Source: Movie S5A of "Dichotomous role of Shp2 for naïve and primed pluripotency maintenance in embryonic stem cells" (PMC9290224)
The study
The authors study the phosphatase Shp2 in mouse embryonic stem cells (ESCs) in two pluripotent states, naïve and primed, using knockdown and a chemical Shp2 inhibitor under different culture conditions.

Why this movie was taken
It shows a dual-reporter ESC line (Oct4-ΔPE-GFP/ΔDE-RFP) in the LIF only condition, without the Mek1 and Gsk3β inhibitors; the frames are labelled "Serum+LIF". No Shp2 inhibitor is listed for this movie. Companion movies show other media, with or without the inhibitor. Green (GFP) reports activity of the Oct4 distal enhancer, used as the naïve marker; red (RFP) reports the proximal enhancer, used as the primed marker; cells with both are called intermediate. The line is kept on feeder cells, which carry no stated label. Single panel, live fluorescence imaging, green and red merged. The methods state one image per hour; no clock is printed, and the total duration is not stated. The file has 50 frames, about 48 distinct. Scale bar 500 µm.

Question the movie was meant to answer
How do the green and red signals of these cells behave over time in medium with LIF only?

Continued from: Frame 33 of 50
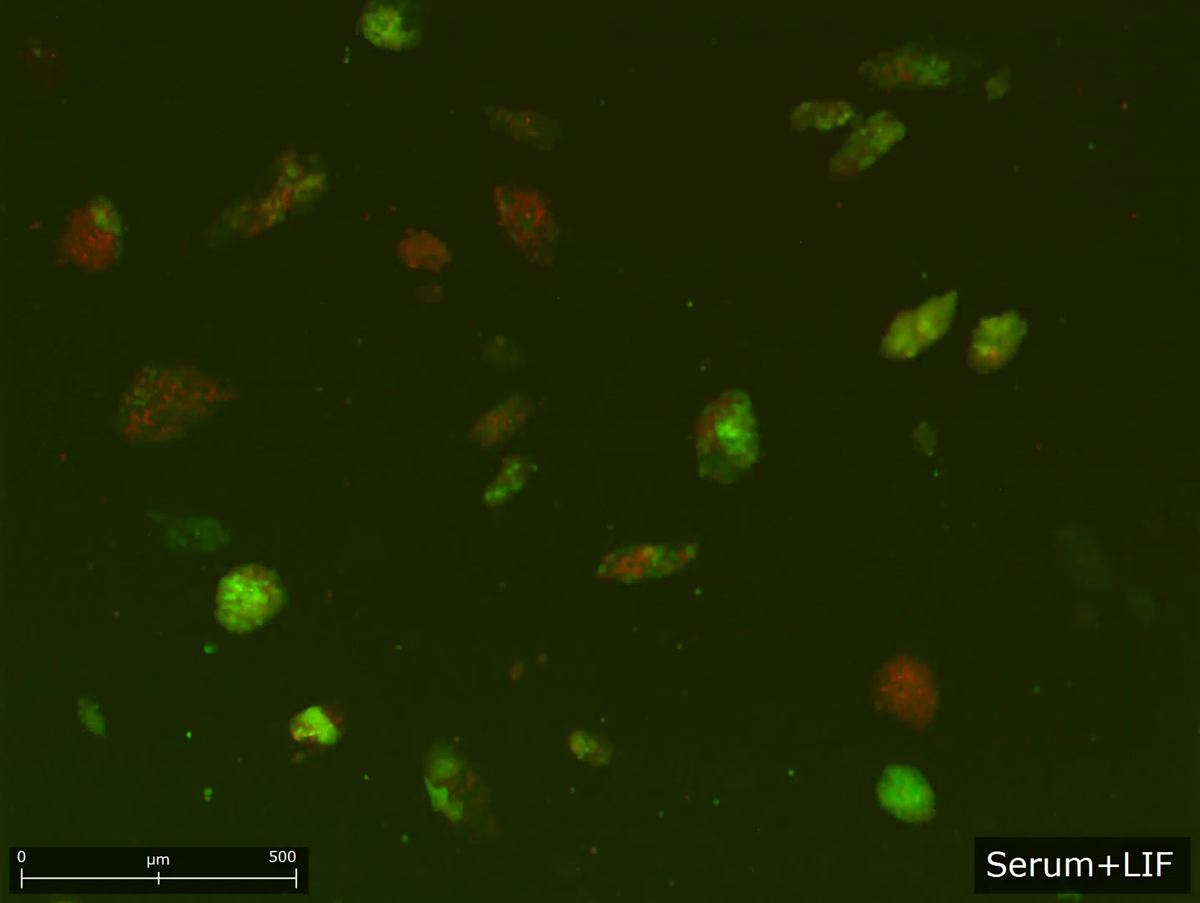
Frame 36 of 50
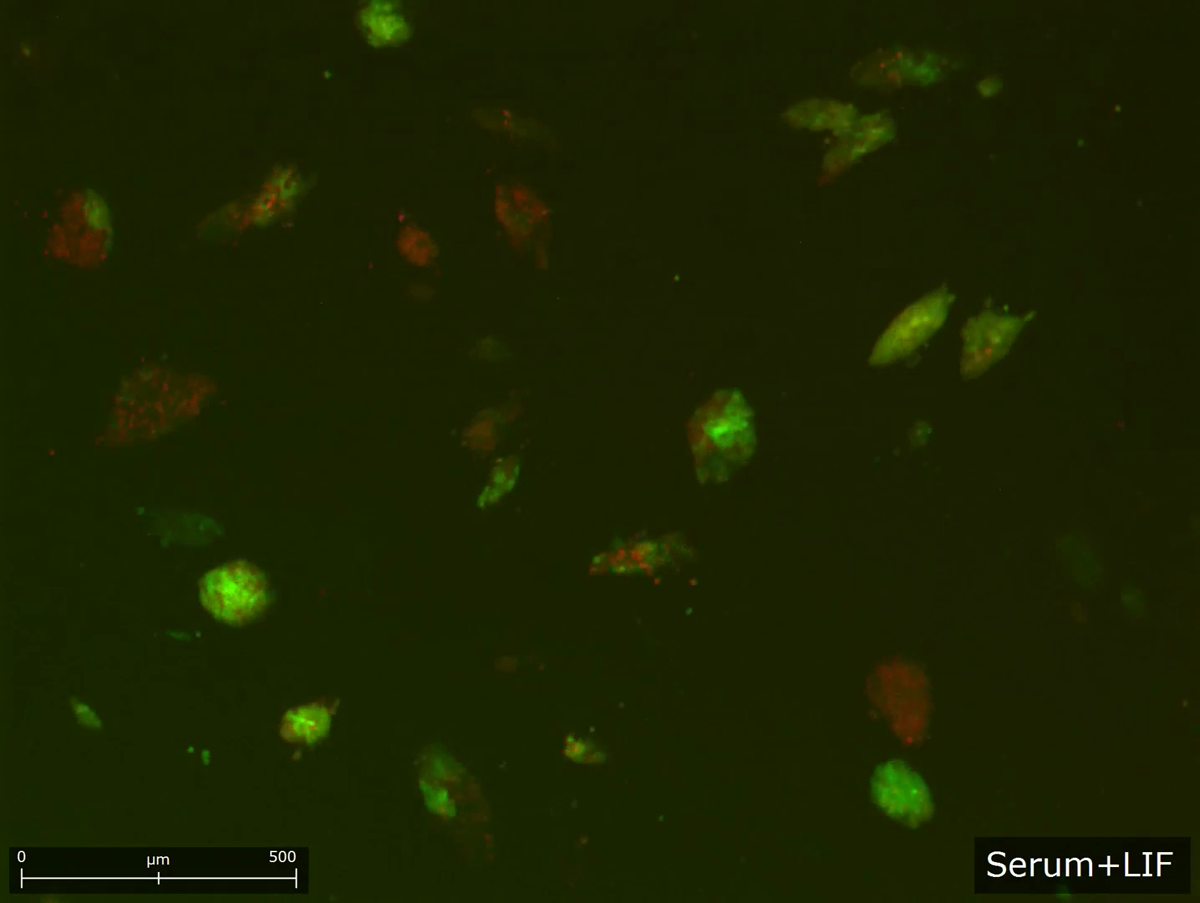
After the probable handling, the surviving colonies spread and put out protrusions while their enhancer states hold over about three hours. One of the paired intermediate colonies smoothed into a spindle; its neighbour first bulged with rounded cells at its edge, then drew into an angular shape with pointed tips, probably as those cells gripped the substrate. The RFP-rich round colony also lengthened toward the GFP-bright one, narrowing their gap, yet neither took on the other's reporter. Its dimming could simply reflect flattening.

Loose single cells may be recovering too: a rounded GFP-positive body beside the large GFP-rich colony stretched into a thin streak, and one orange-red body I had grouped with dying material at frame 33 widened into a dim patch, so it may be a living, reattaching cell.

Loss continues elsewhere. The small intermediate colony shrank to a ragged remnant, and the elongated mixed colony became frayed, with RFP-positive specks beside it, probably shed cells or fragments.

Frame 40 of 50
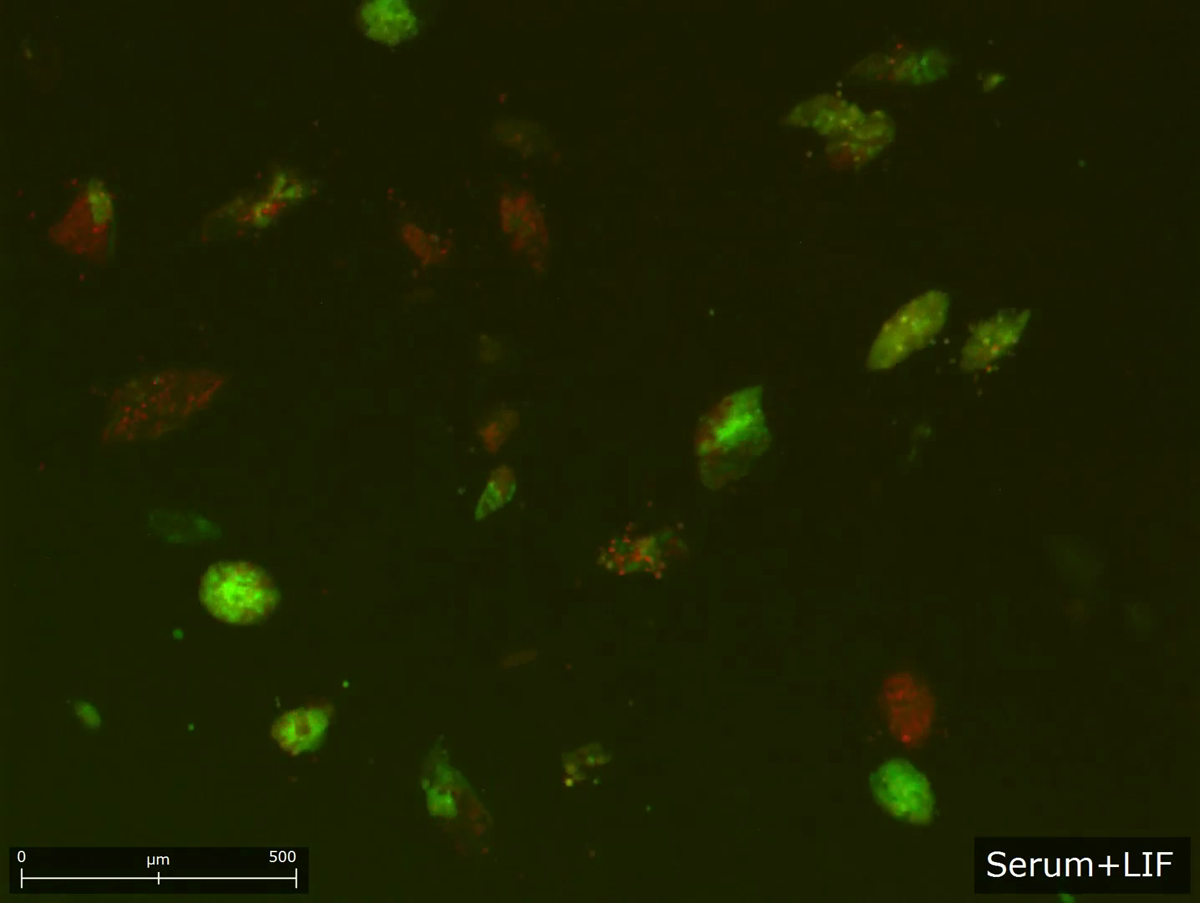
Colonies are changing shape and consolidating while their enhancer states mostly persist. The RFP-rich round colony contracted and brightened over about four hours with its total RFP unchanged; its earlier dimming therefore fits flattening, without requiring a fall in proximal-enhancer activity. Its GFP-bright neighbour still shows no clear RFP. The central mass spread into a more angular shape with both domains intact, and two touching intermediate lobes joined more fully, keeping an RFP-rich end.

The compact GFP-bright ball opened into a GFP-rich rim around a redder centre, probably because cells rearranged, although a local enhancer shift is possible. The large GFP-rich colony widened slightly and also grew brighter, raising its total GFP by about a fifth. Spreading alone would have dimmed it, so its cells are growing and still driving the distal enhancer.

Loss continues: the small intermediate remnant broke into rounded pieces, and the elongated mixed colony became studded with RFP-bright beads, probably dying or detaching cells. The GFP-positive streak I read as possible recovery has rounded up again, so stable reattachment is not supported, whereas the faint orange-red patch remains elongated.

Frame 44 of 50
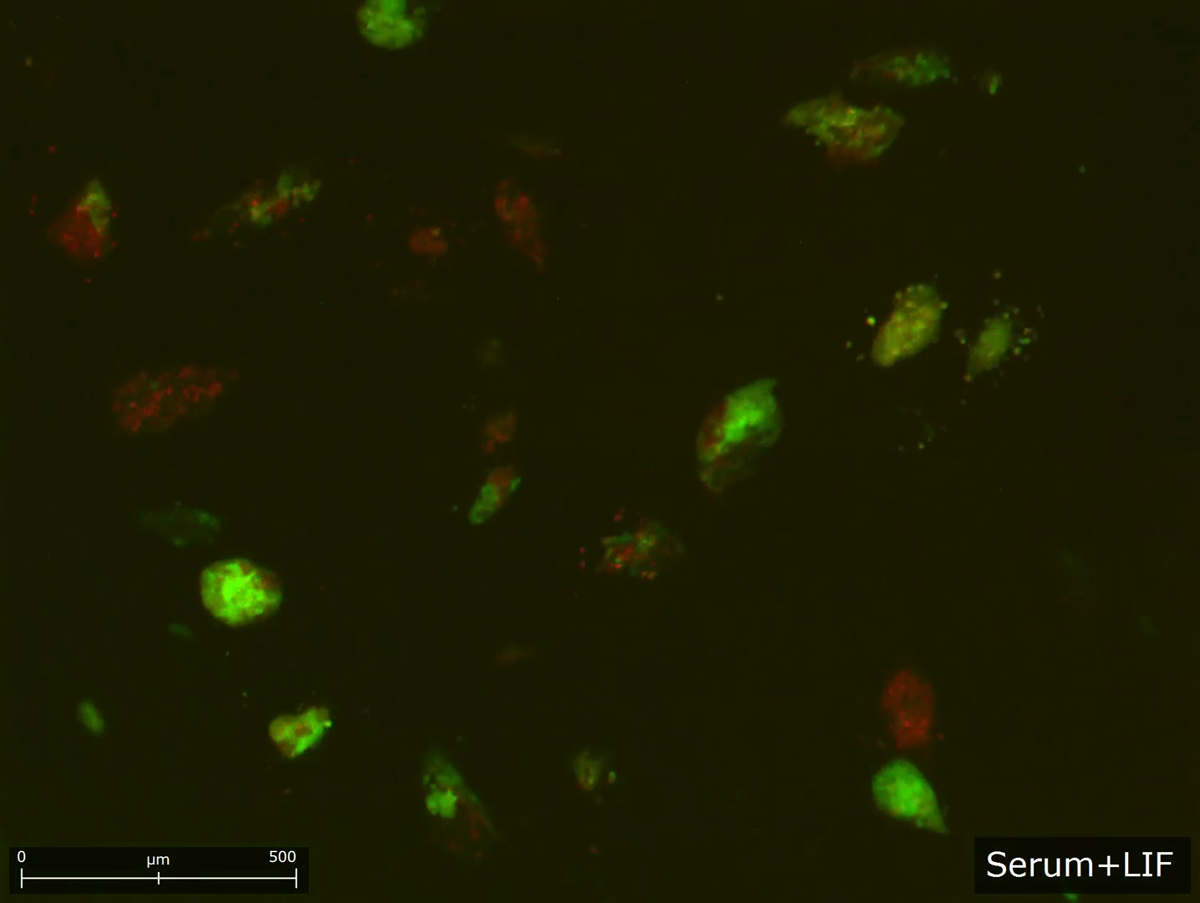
Cells are leaving the intermediate colonies, while the GFP-rich ones keep building up reporter. Over about four hours, the smaller of the paired intermediate colonies contracted to a narrow core as a halo of small GFP- and RFP-positive bodies gathered around it, and its neighbour gained a few at its edge. These are probably apoptotic cells or fragments, though live detachment is possible. The small ragged remnant also released rounded bodies and shrank, and RFP-bright beads dispersed from the elongated mixed colony, so loss again alters the local reporter mix without requiring enhancer switching.

The large GFP-rich colony gained about another quarter in total GFP, a sign of growth with sustained distal-enhancer activity. The central mass widened slightly with both domains intact. The GFP-bright colony drew out a pointed end, probably by gripping the substrate, yet gained no clear RFP despite nearly touching its RFP-rich neighbour. The ring-like colony became lobed and its redder centre less distinct, favouring the rearrangement I suggested at frame 40.

The GFP-positive body beside the large GFP-rich colony has stretched out again after rounding at frame 40, reviving the case for a living, attached cell.

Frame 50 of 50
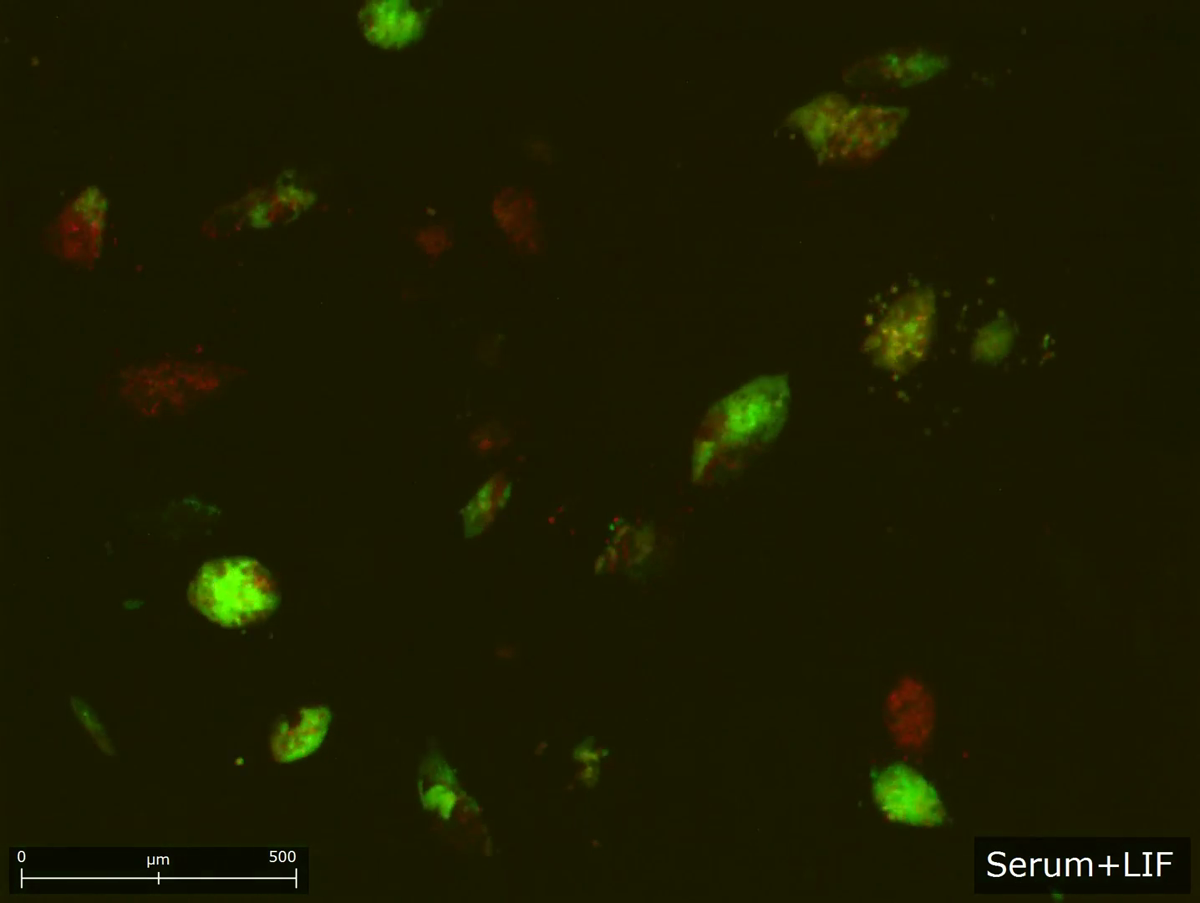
By the end, LIF alone has supported a persistent mosaic: some colonies keep strong distal-enhancer activity, others proximal, and several both. Over these last six hours, the GFP-rich colonies strengthened. The large one gained about 15% in area and nearly 30% in total GFP, consistent with growth and continued distal-enhancer activity, with only a small RFP-positive patch at its edge. The RFP-rich colonies did not keep pace: the large, formerly intermediate one shrank by about a fifth and has almost no GFP left, and two other RFP-rich colonies also became smaller. The central mass lengthened with both reporters still in separate areas, although a GFP-rich strip now stands out at its narrow end, probably through cell rearrangement.

Loss spread to the larger paired intermediate colony, whose smooth surface broke into rounded bodies that gathered around it, probably dying cells; its partner drew into a compact core. The formerly ring-like colony released one GFP-positive body, then another from its opposite end, and opened on one flank into a GFP-rich crescent.

The GFP-bright colony withdrew its pointed end, so that grip was temporary. The GFP-positive body beside the large GFP-rich colony stays elongated, consistent with a living, attached cell.

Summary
Mouse ESCs balance LIF–STAT3 self-renewal against FGF–Erk priming. In other work, ESCs lacking Shp2 show weaker Erk and stronger STAT3 activation, so Shp2 promotes the first and restrains the second (PMC2655646). GFP and RFP report the Oct4 distal and proximal enhancers, although stable reporters probably trail switching. At one image per hour, with two repeated frames, the movie covers about 47 hours.

At the start, most colonies were GFP-rich or intermediate, and clearly RFP-only ones were scarce. By about 8 hours (frame 10), cells had moved and colonies had merged, creating some mixtures without enhancer switching, and RFP had begun to rise in mixed colonies. From about 15 to 29 hours (frames 18–32), RFP came to dominate several formerly intermediate colonies while their GFP faded; most GFP-rich colonies persisted and grew, but the one brightest at the start dimmed and gained RFP. Colonies and loose cells also broke into rounded bodies, probably through death or detachment. Around 30 hours (frame 33), the plate was probably handled and debris was cleared. Afterwards, GFP kept building up in the GFP-rich colonies, several RFP-rich ones stopped growing or shrank, and several intermediate colonies shed bodies. The final population was a mosaic of GFP-rich, RFP-rich and mixed colonies.

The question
In LIF alone, the reporters diverged: the population became neither uniformly naïve nor uniformly primed. Summed over the field, the RFP-to-GFP ratio rose from about 0.4 at the start to 0.9 at 29 hours (frame 32), then eased to 0.7 by 47 hours (frame 50), because total GFP went on rising while total RFP levelled off. These are display intensities, so the direction is firmer than the values. The RFP-rich colony beside a GFP-bright one in frames 32–50 is the clearest case: they end almost in contact, without exchanging states.

The movie answers the question partly. It shows the signals' direction, but merging, loss, flattening and background shifts prevent counting true switches. In the companion LIF+2i movie the ratio starts equally near 0.4 but falls to about 0.1 by 29 hours and almost zero by 47, so the rise in RFP goes with the missing inhibitors. Neither movie reports Shp2 or Erk activity, so this one cannot assign the outcome to them.

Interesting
1. Several RFP-rich colonies began intermediate, whereas the paired intermediate colonies stayed mixed. In the converting colonies total RFP rose first while total GFP stayed roughly level or declined slowly, then GFP fell. Co-expression may therefore be partly leftover GFP diluted by growth, or a poised state whose outcome depends on local Erk activity. The divergence is fairly certain, the cause speculative. An Erk biosensor in tracked cells with short-lived reporters, with and without Mek inhibition, could test it.

2. The central merged mass kept GFP-rich and RFP-rich areas for about a day (frames 25–50). Contact therefore did not equalise reporter state, perhaps because chromatin or local signalling stabilises it, although slow reporter turnover could contribute. The persistence is clear. Short-lived reporters and mixing of sorted cells could test the cause.

3. RFP-rich and GFP-rich colonies both enlarged until about 30 hours; afterwards several GFP-rich ones kept growing while several RFP-rich colonies shrank and mixed ones shed bodies (frames 33–50). Differential survival or growth may therefore shape the mosaic and explain the late fall in the ratio. Confidence is low: few colonies are visible, handling intervened and some GFP-positive cells were also lost. Live caspase imaging, lineage tracking and caspase inhibition could separate selection from switching.

